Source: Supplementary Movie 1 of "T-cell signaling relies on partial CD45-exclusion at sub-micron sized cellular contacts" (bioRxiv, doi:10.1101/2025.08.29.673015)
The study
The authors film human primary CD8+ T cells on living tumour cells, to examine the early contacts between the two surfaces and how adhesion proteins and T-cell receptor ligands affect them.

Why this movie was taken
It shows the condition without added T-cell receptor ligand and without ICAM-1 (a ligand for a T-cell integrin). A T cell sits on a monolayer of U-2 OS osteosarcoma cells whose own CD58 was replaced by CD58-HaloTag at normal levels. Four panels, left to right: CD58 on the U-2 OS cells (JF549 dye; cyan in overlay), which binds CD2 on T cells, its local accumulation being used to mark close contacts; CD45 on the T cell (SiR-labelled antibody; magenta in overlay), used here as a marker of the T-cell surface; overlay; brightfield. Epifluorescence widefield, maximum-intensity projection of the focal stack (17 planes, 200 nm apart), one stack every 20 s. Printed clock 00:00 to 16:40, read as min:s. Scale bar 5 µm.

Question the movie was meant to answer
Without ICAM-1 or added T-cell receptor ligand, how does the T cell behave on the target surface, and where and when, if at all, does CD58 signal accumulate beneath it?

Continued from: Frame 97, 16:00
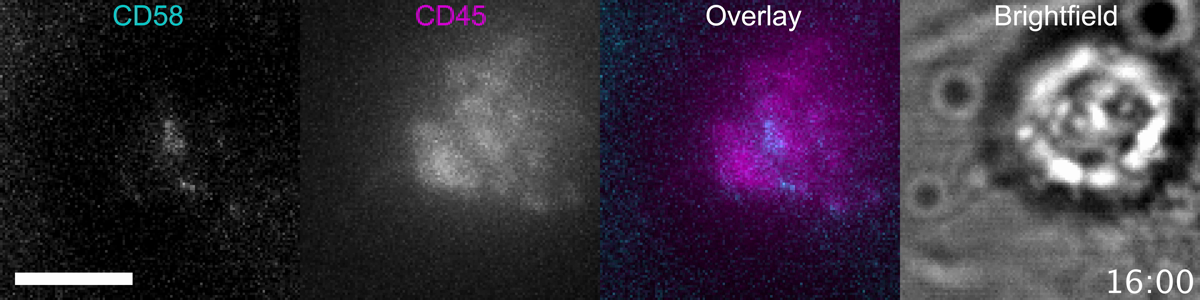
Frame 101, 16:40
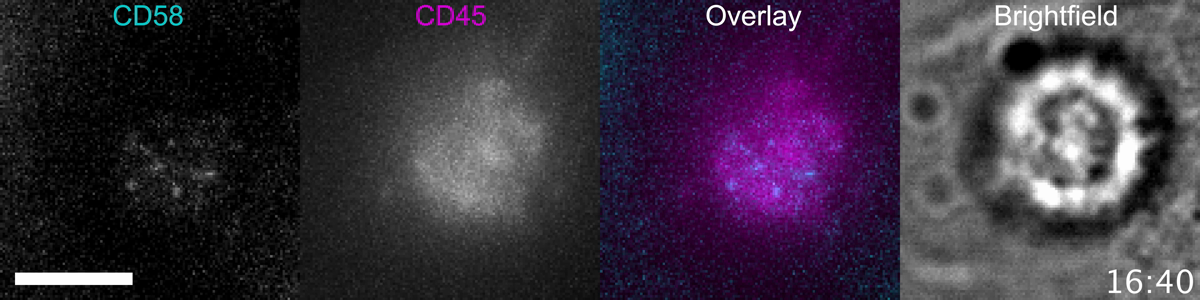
The T cell ends the movie still probing, having traded its central contact for many small ones. By 16:20 the CD58 patch has broken into roughly ten puncta spread over 3–4 µm, and by 16:40 these have rearranged over a similar area. A few remain within about 0.5 µm of earlier sites, including one near the 16:00 streak. Separate microvilli or folds are probably pressing down, some held or re-engaged as others lift.

CD45's cleft softens by 16:20 and is largely gone by 16:40. This favours a transient membrane fold over lasting CD45 exclusion. The lower-flank process is seen only as a small spot at 16:20, then is lost, while the rounded body shifts back about 1 µm, away from that flank.

Without ICAM-1 or added T-cell receptor ligand, this cell makes CD58-rich contacts repeatedly, mostly under its middle. Individual spots usually shift or disperse within tens of seconds, yet the central zone kept raised CD58 for minutes, most strongly around 06:20–07:20. No broad, smooth interface appears in nearly 17 minutes. One cell cannot show which missing ligand accounts for that.

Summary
A human CD8+ T cell probes a living osteosarcoma cell through many small contacts that turn over quickly inside a longer-lived central zone. Where its membrane comes close enough, CD2 can bind CD58 and trap it, so CD58 puncta probably mark microvilli or folds pressing down. Contact precedes filming: at 00:00 the cell is elongated, with faint puncta beneath both ends. By 01:00 it pulls in one end and rounds up, and thereafter shifts and leans by micrometres without sustained migration. CD58 then gathers centrally: a chain at 02:20 becomes a compact spot at 02:40 and separate puncta by 03:40, then returns at 04:00–04:20. Central engagement is strongest at 06:20–07:20 and stays raised while it gathers and spreads, with compact spots at 09:00 and 10:20–10:40. From 11:20 the cell makes weaker, scattered puncta, with a lull at 13:00, a central pair at 13:40 and about ten puncta at 14:20; the target's own CD58 signal also dims by about a third, so bleaching may contribute. Meanwhile CD45-marked lobes and processes extend and withdraw, mostly without clear CD58. At 16:40 the contact is still patchy, with puncta spread over 3–4 µm.

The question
The T cell stays over the target, probing and reshaping with little net travel. CD58 accumulates from the first frame to the last, mostly beneath its middle and sometimes beneath its flanks or edges. Typically five to ten puncta are detectable at once. Only about a third have a punctum within 0.4 µm 20 s later, against about a sixth after several minutes, so most individual contacts turn over within tens of seconds; a few hold longer (10:20–11:00). The central zone itself keeps CD58 above its surroundings from about 01:00 onward. No broad, smooth interface forms (03:40, 11:00, 13:40, 16:40), and CD45 is not dimmer at the puncta than 1 µm away, so exclusion is not resolved here. The movie answers where and when clearly for this cell, within 20-s sampling. It only partly answers how these conditions shape behaviour, and CD58 brightness cannot fully separate bound receptor from folded target membrane. In the companion ICAM-1 movie, one T cell goes from almost no puncta to about 20, well separated beneath most of its footprint, within about four minutes. That fits a role for ICAM-1 in multiplying and spreading contacts, but it compares single cells.

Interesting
First, the central zone stays enriched for minutes while the spots inside it change and the body leans over it (04:00–04:40, 06:20–09:40). The target may have a locally accessible patch, or the T cell may keep pressing there. Confidence is high that the zone outlasts its spots, low for the cause. Labelling target glycocalyx and T-cell actin together, then thinning the glycocalyx enzymatically, would help separate these.

Second, a thin CD45 process on one flank can be followed on and off from 06:20 to about 15:00, with no lasting CD58 accumulation, through swelling, thinning and a lobe that spreads and withdraws around it. It may be a tether or retraction fibre, perhaps anchored by something other than CD2–CD58, and could help keep the cell in place. Confidence is moderate that it is one structure, low for its role. Cutting it with a laser while tracking the body would test that role.

Third, most other CD45 projections also gather no clear CD58, so reaching out and binding appear uncoupled. They may pass above the target, meet a glycocalyx barrier or carry little CD2. Confidence is moderate, as weak contacts could escape detection. Fast volumetric imaging with labelled CD2, and a CD58 mutant unable to bind CD2, would distinguish missed contacts, real binding and folded target membrane.

